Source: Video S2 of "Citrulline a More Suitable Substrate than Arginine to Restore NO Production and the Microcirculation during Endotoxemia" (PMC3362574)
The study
The authors infuse male C57/Bl6 mice intravenously with endotoxin (LPS) or saline for 18 h, add L-citrulline, L-arginine or L-alanine during the last 6 h, and examine the small-vessel circulation of the gut, amino-acid levels and nitric oxide production.

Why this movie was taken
It is the representative live recording of one LPS-Ala mouse, given LPS (0.4 µg per g body weight per h) with L-alanine as the isonitrogenous placebo amino acid. Companion movies show the other treatment groups. After the infusion the mouse was anaesthetised, a jejunal segment was brought out and cut open lengthwise, and the villi of the mucosa were viewed with a sidestream dark-field (SDF) imager held on a stand. Single greyscale panel; there is no fluorescent marker, and vessels are seen because blood in them looks dark. The authors score perfused vessels, in total (1 to 50 µm diameter) and small (10 µm or less). 90 frames; frame interval and scale are not stated, and no clock or scale bar is printed.

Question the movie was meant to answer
In this treatment group, which vessels of the jejunal villi carry moving blood, and how is flow distributed among vessels of different size and among villi?

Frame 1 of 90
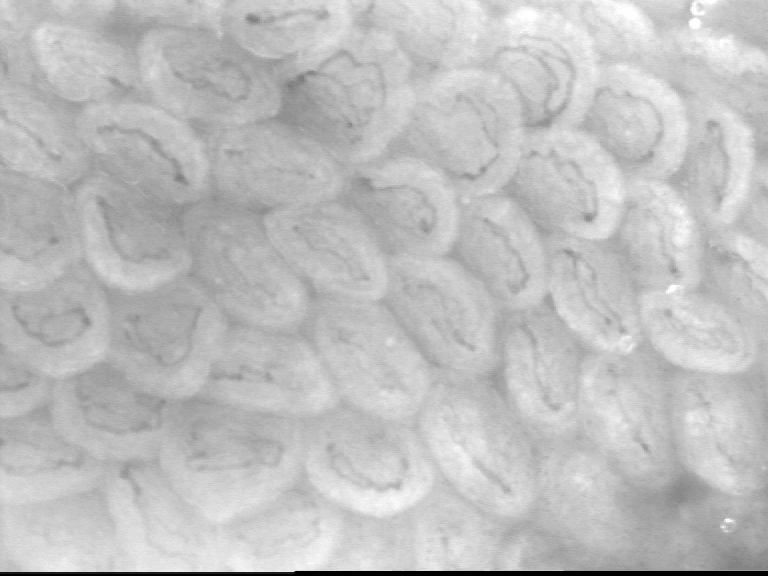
These leaf-shaped jejunal villi are seen nearly end-on, each a pale rim of absorptive epithelium around a core of lamina propria, where haemoglobin in red cells makes the vessels dark. In the mouse villus, an arteriole normally climbs toward the tip and breaks into a capillary net just beneath the epithelium, which drains into a venule. That net delivers oxygen and carries off absorbed nutrients, and nitric oxide made from arginine by the endothelium helps keep it open. Endotoxin is known to disturb this supply through inducible NO synthase, arginine consumption, endothelial activation and sticking leukocytes. Alanine provides nitrogen but is not an NO precursor, so this animal shows endotoxemia without that substrate support.

At this moment blood fills the villi unevenly. Many hold one or two dark, winding vessels following the inner edge of the epithelium, often ending in a darker spot, probably where a larger vessel turns down toward the villus base. Fine cross-links are visible in only some villi, and several cores look almost empty, either because their capillaries hold few red cells or because they lie out of focus. The epithelial rims look largely continuous. A dark vessel contains red cells, but only later frames can show whether they move.

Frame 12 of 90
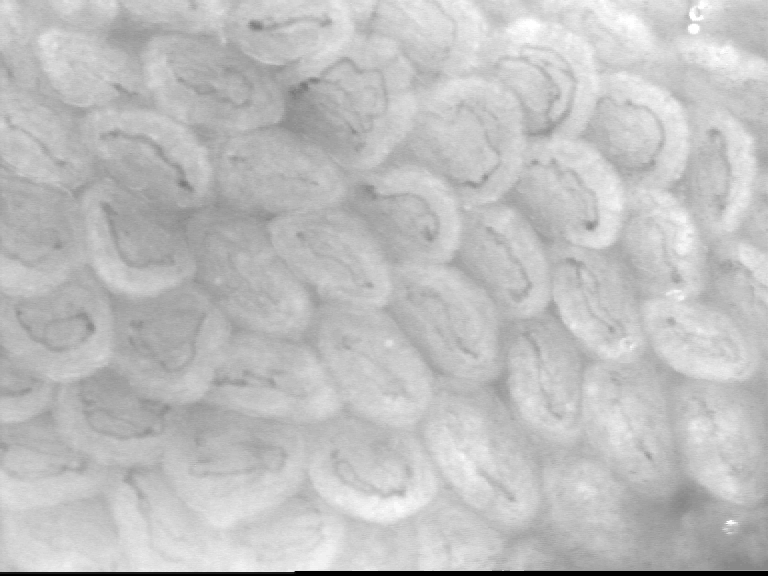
Red cells are already moving in some villi while they barely creep in others. In the rounded villus with paired marginal strands, small dark and pale stretches (clusters of red cells and plasma gaps) travel along both strands toward the dark end spot, fast enough to run the length of the outer strand in about 20 frames. Marginal vessels in two other villi, one L-shaped and one U-shaped, carry blood at a similar pace. In two villi that each show a single oblique marginal vessel, the same kind of pattern advances toward the dark end by less than a tenth of the vessel's length over the interval. In the broad rounded villus it hardly moves.

Equally dark vessels therefore differ many-fold in red-cell speed, so the amount of blood a villus holds does not tell how well it is perfused. Neighbours share one systemic pressure, so the difference probably arises locally, in the resistance of each villus's own supply or drainage. Sluggish flow beside brisker flow is known in endotoxemic gut, but this interval alone cannot assign the cause.

The mucosa also drifts by less than a tenth of a villus length, with villi and vessels carried together. The red-cell patterns move relative to the vessel walls, so this drift does not explain them.

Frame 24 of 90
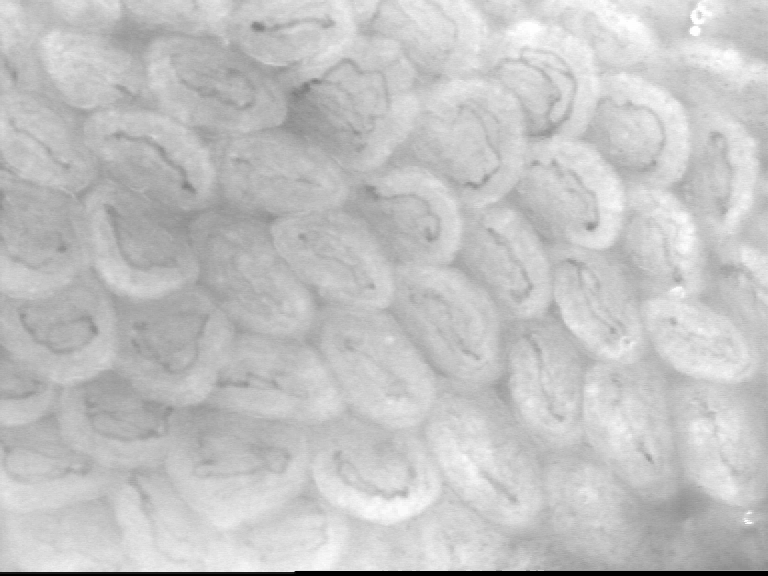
Blood has almost stopped in several villi while others keep flowing. In a villus whose arched marginal vessel ends in a hooked dark spot, the red-cell pattern advances only about a twentieth of the arch in 12 frames, and in the broad rounded villus it advances about as little. In a villus with an angular marginal vessel it stays nearly fixed to the wall. Meanwhile the U-shaped vessel of another villus could be traversed in about 16 frames, and a villus with nested loops passes red cells down its inner strand in about 20. These vessels stay dark whether their blood moves or not, because slow blood still contains red cells.

This is uneven perfusion in the strict sense: transit differs more than tenfold between villi at one moment. Slow transit leaves more time for oxygen extraction but brings less oxygen in, so the absorptive epithelium over the near-stalled vessels is probably the worse supplied.

The crawling pattern in the arched vessel moves away from its hooked end, which makes that spot an inflow point, whereas in the paired-strand villus red cells travelled toward the spot. The dark spots are therefore not one kind of vessel, though most fit places where a vessel turns toward the villus base.

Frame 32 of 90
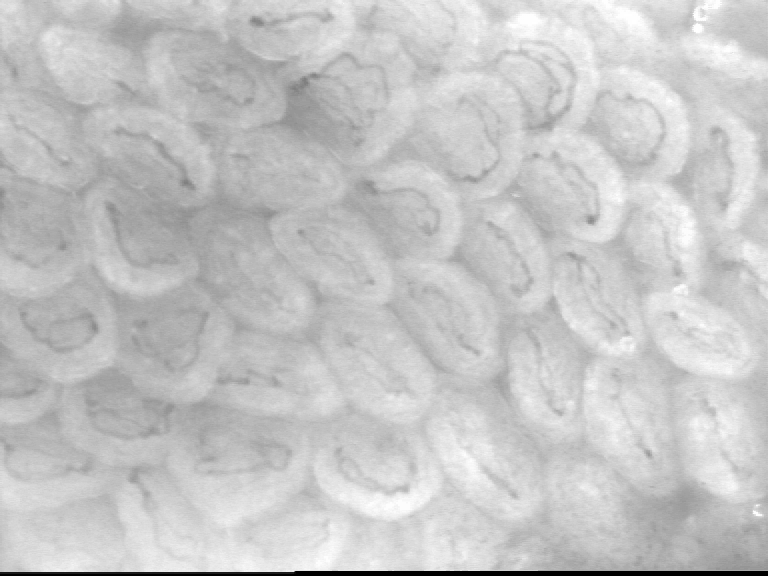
Flow begins to pick up in some of the nearly stalled villi. In the arched vessel the red-cell pattern, which had been creeping, now moves roughly three times faster away from its hooked end. In the broad rounded villus the pattern about doubles its pace. The vessel of the angular villus still hardly moves. No calibre change is visible along these vessels, so the change in driving pressure or resistance probably lies upstream, for example in an arteriole relaxing below the focal plane, or downstream in a draining venule.

The rounded villus with paired strands clarifies its own circuit. The thin inner strand runs beside the outer marginal vessel, and both carry red cells toward the same dark end spot, clearly in the outer strand and more faintly in the inner. They are therefore probably parallel capillary paths that converge on an outflow, not a feeding and a draining limb.

Flow in that villus still crosses the outer strand in about 20 frames, so neighbouring villi are now changing independently. The mucosal sheet meanwhile drifts back the other way; wall movement could compress or release the supplying vessels, but nothing here shows that it does. No villus shortens individually.

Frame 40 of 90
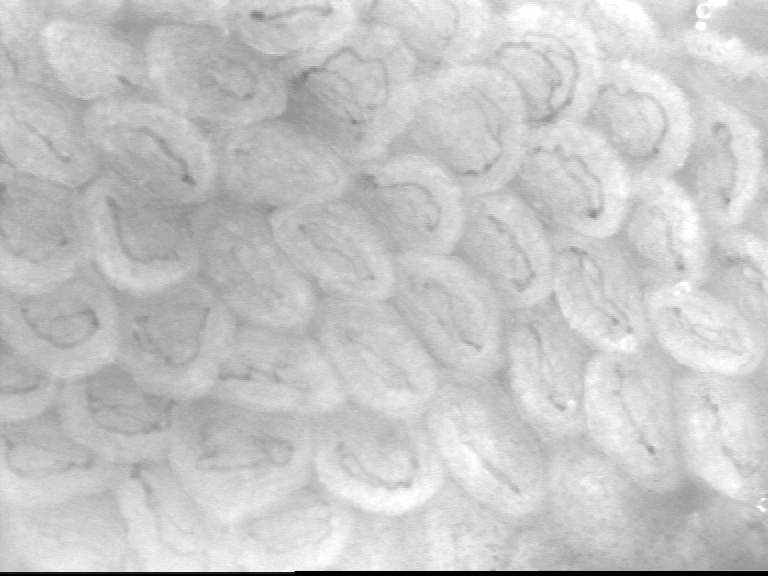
The slow villi speed up further. Along the arched vessel, red cells and plasma gaps now cover about a third of its length in the interval, and the broad rounded villus moves its pattern at twice the previous pace. The angular villus, nearly still until now, starts to move as well. In the arch the acceleration runs through the whole visible vessel, as expected when the pressure across one continuous tube rises, not when a single trapped cell breaks free.

At the close of the interval, the upstream part of the broad rounded villus's outer vessel and that of an oblique marginal vessel turn paler, the first sign that blood with fewer red cells is entering them. The paired-strand villus keeps sending red cells down its outer strand to its end spot at its earlier speed.

In another villus, which had shown little beyond a dark end spot, a thin vessel becomes visible along the long axis. Its epithelial rim sharpens at the same time and no red-cell front crosses the core, so it has probably come into focus rather than newly filled.

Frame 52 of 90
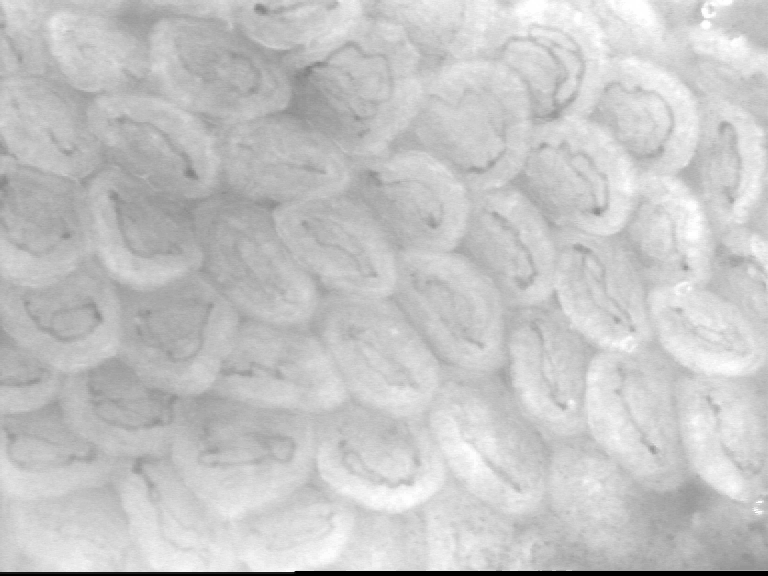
A wave of red-cell-poor blood enters several villi whose flow has restarted. In the broad rounded villus, the outer vessel loses its darkness from its upper end downward: its upper part is pale in the mid-forties and by frame 52 the pale stretch has reached the lower part, while the scalloped upper margin is beginning to darken again behind it. In the arched vessel a pale stretch appears at the hooked end at about frame 47 and covers most of the arch by frame 52. Two oblique marginal vessels also pale progressively along their length.

Because the pale stretch advances along each vessel in the direction its red cells were already travelling, it is moving plasma with few cells, not a vessel closing or a change of focus. It probably formed where blood had moved slowly, since red cells and plasma can separate in near-stagnant or unevenly branching vessels. For the villus, such a stretch brings flow but little haemoglobin, so oxygen delivery briefly stays poor even as speed recovers.

Flow is not rising everywhere. Red cells in the paired-strand villus slow to little more than half their earlier speed. Opposite changes in nearby villi suggest that blood is being redistributed locally, although separate causes in each villus are also possible.

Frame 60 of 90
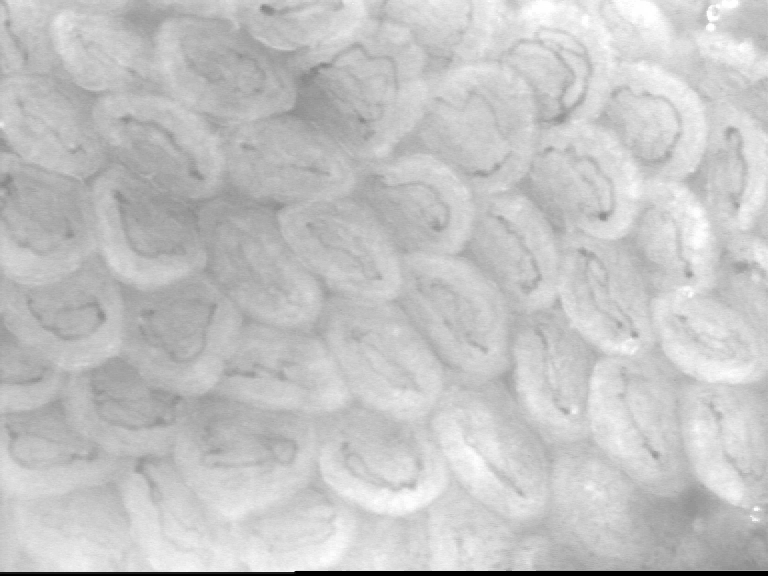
The restarted villi refill with red cells behind the passing plasma. In the broad rounded villus the upper half of the outer vessel is dark again, while the pale stretch has moved on to its lower half. In the arched vessel the pale stretch reaches the end opposite the hook and darker blood follows along the whole arch by frame 60. Blood there now crosses the arch in about 11 frames, many times faster than early in the recording. The angular villus, almost still for its first 30 frames, also flows freely. One oblique vessel remains pale along much of its course, so red cells return unevenly.

The slender villus beside the paired-strand one has changed in the opposite way: its red cells would now need about 40 frames to run the vessel, compared with about 13 in the preceding interval. The nested-loop villus slows too. This reciprocal pattern again fits a shift of flow between neighbouring supplies, perhaps as their arterioles change tone out of step, though the arterioles themselves are not in view.

In an elongated villus with two strands, a bright plasma gap starts along one strand from a dark spot at one end toward the spot at the other. That is the first traceable flow there and marks the first spot as inflow.

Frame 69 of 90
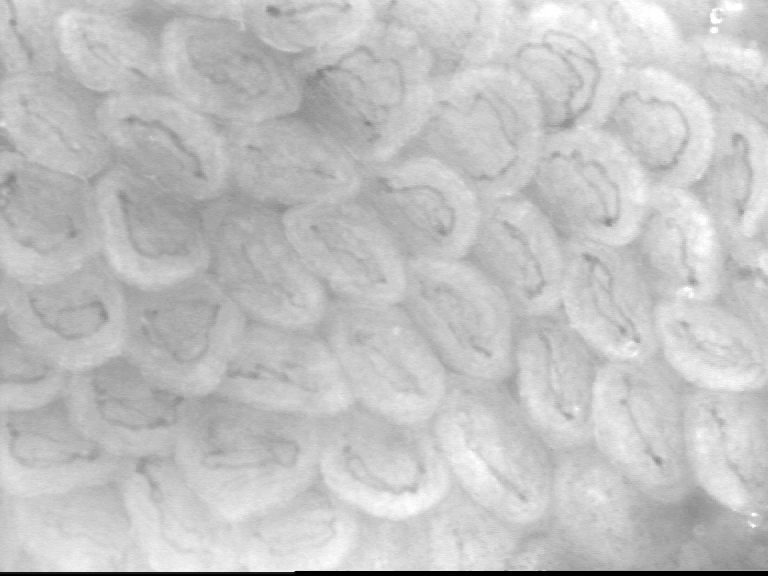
The red-cell-poor stretches are washed out of the villi. In the broad rounded villus the pale stretch leaves the outer vessel and passes into the thick dark segment at its lower margin, and by frame 69 the outer vessel is filled along its length again. In one oblique vessel it reaches the dark end, which pales briefly as it passes. The thick segment receives the flow of the whole outer vessel, so it is a draining vessel, probably venular. In the angular villus a narrow plasma gap travels most of the marginal vessel, at a pace that would cover it in about 20 frames.

The villi that slowed stay slow. Red cells in both strands of the paired-strand villus and in both limbs of the nested-loop villus now move at about a third or less of their pace near the start. Those vessels remain dark and well outlined, so their appearance alone would not reveal the fall in flow.

In the elongated villus, two strands divide around a small pale island of lamina propria and both stay filled. The plasma gap that entered one of them completes its run to the spot at the far end, so that strand is perfused; the other strand's flow cannot be followed.

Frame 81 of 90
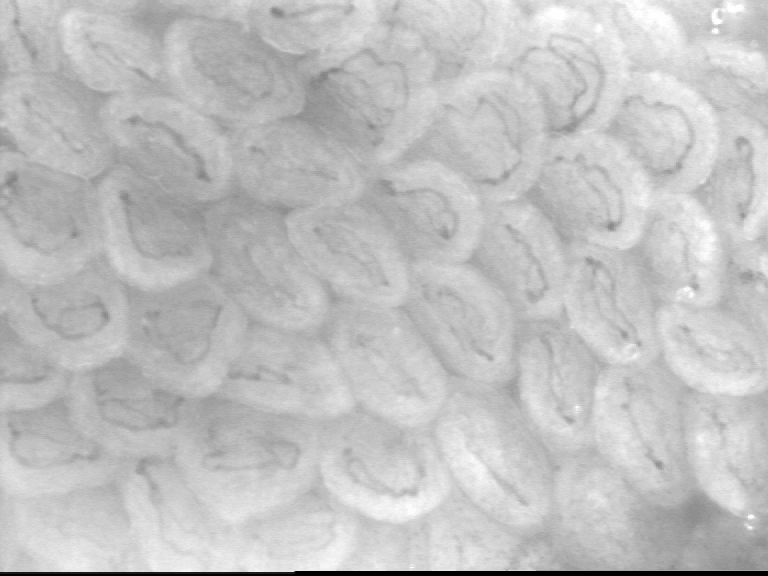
Fast and slow villi now have exchanged roles. The arched vessel, almost stalled early on, is crossed in about 11 frames, and the broad rounded and angular villi keep flowing well. Red cells in the paired-strand villus need close to 60 frames to travel the outer strand, about three times as long as at the start, and the slender villus next to it stays slow. No vessel visibly changes calibre, so the resistance that sets these speeds probably lies outside the visible stretch, in the supplying arterioles or draining venules.

In the rounded villus, slow-moving red cells in both paired strands still run toward the dark end spot where the strands meet. Converging flow identifies that junction as an outflow, where capillaries join a vessel that probably drains toward the villus base. The elongated neighbour is arranged differently: its two strands come together at one end but finish at the other in two separate dark spots lying side by side.

The slow villi keep their full outline of blood. Flow has fallen without the vessels emptying, which is what sluggish perfusion looks like, as distinct from closure.

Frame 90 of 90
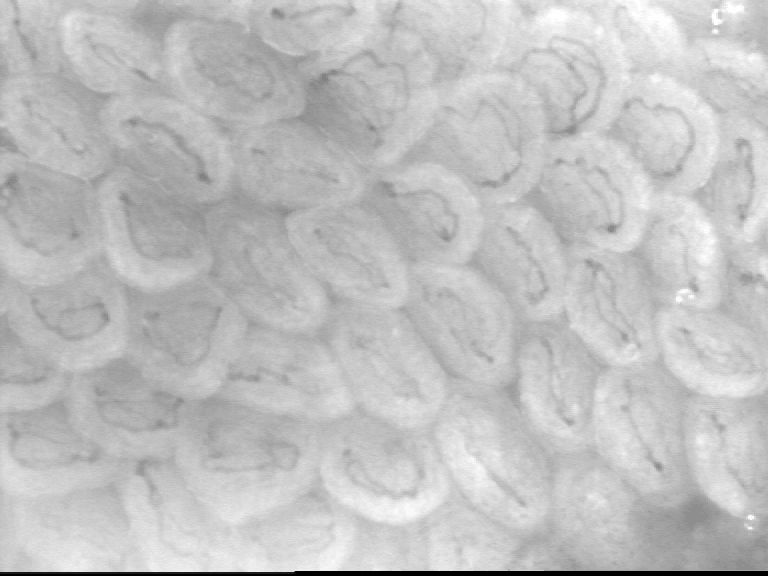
The villi end the recording filled in much the same pattern as they began, but with flow distributed differently among them. The arched vessel and one oblique vessel remain brisk, the angular villus has slowed again from its peak, and red cells still crawl down both strands of the paired-strand villus and both limbs of the nested-loop villus. No vessel opens or closes in this last interval.

In the elongated villus with two strands, both stay filled, running from a spot at one end to two neighbouring spots at the other. The villus next to it, toward the base of the field, has one thin vessel between two spots, and no red-cell pattern can be followed along it. Such a vessel may be stalled, or its cells may pass too densely or too quickly to trace.

Across the movie, this LPS-alanine mouse therefore perfuses its villi unevenly in space and unsteadily in time: single villi go from near-stasis to brisk flow while others decline. That is intermittent and sluggish flow of the kind described in endotoxemic mouse jejunum (PMC3897658), but one animal cannot show whether endotoxin, or the lack of an arginine source, is the cause.

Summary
Each jejunal villus carries blood through fine vessels just inside its absorptive epithelium, where red cells can deliver oxygen and absorbed nutrients can enter the blood. In this LPS-alanine mouse the outlines of the filled vessels change little from frame 1 to frame 90, but red-cell movement inside them does. Over the first 20 to 30 frames, blood is almost stalled in several villi, including one with an arched marginal vessel, one with an angular vessel and a broad rounded one, while others flow briskly. From about frame 20 the arched and broad villi accelerate, and from about frame 30 the angular one follows. The arched vessel is crossed in about 11 frames by frame 60, whereas early on 12 frames moved its blood only a twentieth of its length.

Between about frames 38 and 70, stretches of red-cell-poor plasma travel through several of these vessels, followed in the arched and broad villi by darker blood. Meanwhile the rounded villus with paired strands, its slender neighbour and a nested-loop villus slow to about a third of their early speed or less without emptying. The mucosal sheet drifts by up to about a quarter of a villus length and turns very slightly. One axial vessel that appears by frame 40 probably came into focus. Frame intervals are unknown, so absolute speeds cannot be given.

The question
The movie answers the question in part. Moving blood can be followed in the marginal vessels of at least ten villi, with direction and relative speed; at any moment the speeds differ many-fold between villi, and several villi change strongly within the recording. Flow is therefore uneven and intermittent, and darkness is a poor guide to it. Most fine core cross-links, and some marginal vessels, show no traceable pattern and may be stalled, too fast, too dense or out of focus. Without a scale the 10 µm limit cannot be applied, so flow cannot be divided by size class.

The companion movies give context. With the same tracking, steady slow movement could be followed in 13 of 52 vessel segments here and 12 of 31 in the LPS-arginine movie, but in only 2 of 57 in the control and 4 of 53 in the LPS-citrulline movie. Those two show well-filled vessels, so their blood probably passes too fast or too evenly to trace. This fits sluggish flow after LPS that arginine did not correct, but it is one animal per group, and the count measures traceable slow flow, not the authors' perfused-vessel score.

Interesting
First, nearby villi change speed in opposite directions: the arched, broad and angular villi speed up as the paired-strand, slender and nested-loop villi slow down. Arterioles may be changing tone out of step, or movement of the gut wall may compress some supplies and release others; the early speeding-up begins soon after the sheet reverses its drift. I am sure of the opposite changes, not of the cause. Imaging arteriole diameter in the submucosa together with villus flow would test it.

Second, restarted flow brings plasma with few red cells, clearest in the broad villus at frames 40 to 61. Red cells and plasma may separate during near-stasis or at uneven branches. If so, a villus could be perfused yet briefly poorly oxygenated. I am confident that the pale stretches move. Labelled red cells with a plasma dye and an oxygen probe would test the rest.

Third, dark end spots mark both entry and exit points. Blood leaves the hooked spot of the arched vessel, while two strands converge on the spot of the paired-strand villus, which suits a draining junction. I am sure of the directions there, less sure which vessels are arteriolar or venular. Depth imaging with an arteriole marker would settle it.

